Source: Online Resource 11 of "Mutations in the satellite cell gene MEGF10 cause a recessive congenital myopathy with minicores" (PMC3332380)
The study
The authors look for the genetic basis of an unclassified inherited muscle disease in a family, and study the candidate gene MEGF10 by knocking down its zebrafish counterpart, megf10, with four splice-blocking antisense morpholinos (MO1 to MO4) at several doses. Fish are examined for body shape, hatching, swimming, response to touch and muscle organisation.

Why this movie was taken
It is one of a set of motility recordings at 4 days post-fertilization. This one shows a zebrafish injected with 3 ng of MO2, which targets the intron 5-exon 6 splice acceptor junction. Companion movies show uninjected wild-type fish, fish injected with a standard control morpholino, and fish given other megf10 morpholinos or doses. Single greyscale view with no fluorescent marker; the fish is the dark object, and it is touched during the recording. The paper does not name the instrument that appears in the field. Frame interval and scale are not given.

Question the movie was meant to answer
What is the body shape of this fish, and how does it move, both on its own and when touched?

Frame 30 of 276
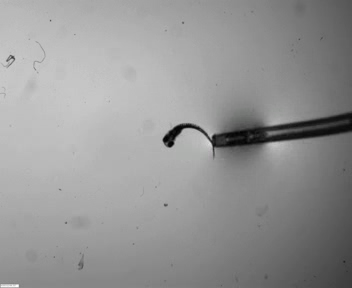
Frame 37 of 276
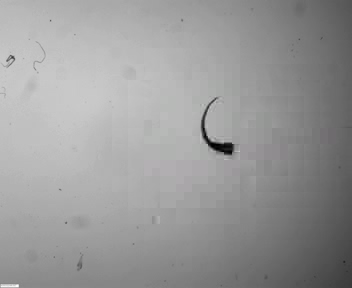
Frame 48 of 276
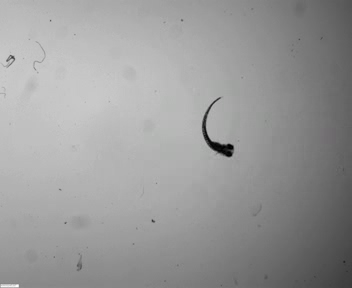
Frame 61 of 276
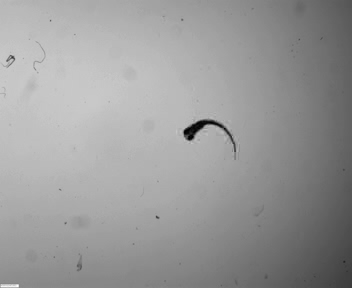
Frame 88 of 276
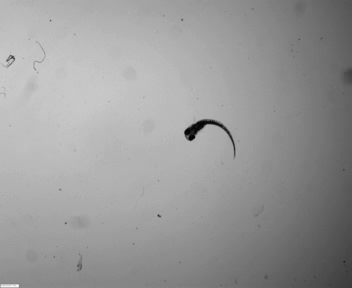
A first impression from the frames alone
Bouts without contact cluster after touches: each contact is followed by a response, a short rest and a second bout. Seen: contacts at 29-30, 120 and about 225 are each followed by movement in the next view, a still interval (44-48, 127-138, 240) and then another bout with no probe in view (52, 142, 241). The second bout is about 16-22 frames after contact each time, within the six-frame view step. By contrast, no bout is seen before the first touch (7-30) or in the longer rests (61-120, 181-225, 247-271). The only other bout (172) coincides with the probe at the edge of the field. Inference: the movie may contain little truly spontaneous swimming, and the untouched bouts may be a repeatable after-response or lingering arousal. That changes the answer to how the fish moves on its own. Established: larval zebrafish can stay more active for a while after a startling or aversive stimulus. Only three touches and sparse views, so chance is possible.

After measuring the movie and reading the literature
Curled fish sometimes moves again after a touch
After 3 of 3 touches this curly-tailed zebrafish moved or was displaced, paused and moved once more, but 1 of its 4 untouched bouts came long after a touch, and with no undisturbed recording the pattern cannot be told apart from ordinary stop-and-go swimming.

The deciding test, an undisturbed recording of a morphant, does not exist among the 6 clips I examined, so the cause of the untouched bouts stays untested.

A larva with a muscle defect is judged on whether it moves by itself and when touched. The first reader noticed that this strongly curled fish moved after each touch, rested, then moved again untouched, and asked whether those bouts are a lingering reaction.

The core sequence is there after 3 of 3 touches. Following contacts at 25-36, 115-120 and 223-228 the fish turns or is displaced, lies still, then turns again at 49-60, 139-150 and 241-246 with no probe in view. The dish does not move. Three details change its weight. Each exposure is repeated six times, so there are only 45 real images, and the 'repeatable' delay is two or three exposures after first movement. A fourth no-contact bout at 169-174 comes 48 frames after the second response, with the probe only at the far edge; 0 of 2 other approaches brought a bout. And there is no quiet baseline, because the probe is in view from frame 7. The first and third contact responses may include push or drag.

Clustering is suggestive, not settled. Onsets fall in 3 of 9 early no-probe exposures and 0 of 18 later ones: p=0.009-0.03 by free placement, 0.08 with the fourth bout, and 0.07-0.11 conditioned on one bout per window. All are post hoc, from one fish.

The fixed second bout is repeated in 0 of 5 companion clips, with 1 testable. Movement without touch is seen: a COMO fish moves before a probe arrives, and the 6 ng MO2 fish is blurred in 22 of 24 exposures while its dish is stationary, though the dish had been moved just before. The 3 ng MO1 fish is quiet until one effective stimulus, then swims repeatedly, which favours general arousal; a 6 ng MO1 fish stays still for 8 exposures after a dish shift, which does not.

Published 4 dpf larvae swim at about 0.36 episodes per second with great variation (PMC3677137). If an exposure is about 0.2 s, which is inferred, three untouched bouts is unremarkable. The caption already says the fish rotates 'either autonomously or in response to touch', without timing; Fig. 3 plots no motility.

Judgement: ordinary intermittent swimming 50%, general arousal 38%, fixed second-bout response 8%, undersampled escape 4%. What remains is a caution for this one fish: the clip alone cannot certify 'autonomous' movement, because almost every untouched moment follows a touch.

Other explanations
1. Non-specific arousal after disturbance, about 38%. For: the early clustering above; MO1 3 ng has no clear self-driven bout from 7 to 168 despite probe contacts, then swims repeatedly to 294; 6 ng MO2 rests at 199-228 and moves again just as its dish is shifted at 229-240. Against: 6 ng MO1 is shifted with its dish at 187-198 and then stays still for 8 exposures, 199-246; the late bout at 169. Needed test: touched versus untouched bout rate; not available here.

2. Stereotyped delayed second bout, about 8%. For: 3 of 3 touches, delays 3, 3, 2 exposures after first movement. Against: 6-frame steps; 1 of 4 bouts off-schedule; no match in the 1 of 5 testable companion clips; conditioned p=0.07-0.11.

3. One prolonged escape undersampled by the recording, about 4%. For: one image per 6 frames; the third touch fits best, with a small contact response and the larger turn at 241. Against: sharp, nearly unchanged poses between bouts (overlap 0.73 at 43, 0.89 at 133).

4. Drag, dish movement or flow causing the second bouts: not supported for 49, 139 and 241 (no probe, fixed debris shift 0.0-0.1 px in the clean region, blurred tail). Not excluded for the displacement at 229-234.

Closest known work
Nearest: PMC3332380 (opened), same fish and clip; reports autonomous and touch-evoked rotation. What is left beyond it is only the timing in 1 fish, which is not shown to be non-random.
PMC3677137 (opened): spontaneous 4 dpf swimming, 0.36 +/- 0.36 episodes/s, 65% motile; same stage, but larvae with inflated bladders and no touch.
PMC8319623 (opened): review defining arousal by locomotor activity and responsiveness, with stimulus-driven arousal in larvae (water flow, raphe); same concept, no two-bout touch response in the passages read.
PMC4351627 (opened): sustained responses to small water motions; opposite sign (motion damping), no touch.
PMC6162336 (search result only): mechanical stimulus raises locomotion in C. elegans; different animal.
PMC12180146 (search result only): escape kinematics in dystrophic zebrafish; better method, different claim.
No paper on a fixed second bout in megf10 morphants was found in 9 searches of openly licensed abstracts; a limited search.

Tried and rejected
Second bouts as compression or splice artefacts: rejected, pose and heading differ before and after. Dish movement in the main clip: rejected, fixed debris shift 0.0-0.1 px in one region; the second, weaker region reads up to 1.3 px, in exposures when the probe enters, leaves or shades the field. Bout at 169 as a reaction to probe entry: not supported, 0 of 2 other approaches evoked a bout, but one coincidence cannot be excluded. My first use of the 6 ng MO2 clip as an undisturbed baseline: weakened, its dish moved at 13-54 and 229-240. The automatic fish mask fails when the probe touches the fish; those exposures were judged by eye. The large jump at frame 7 is the blank start.

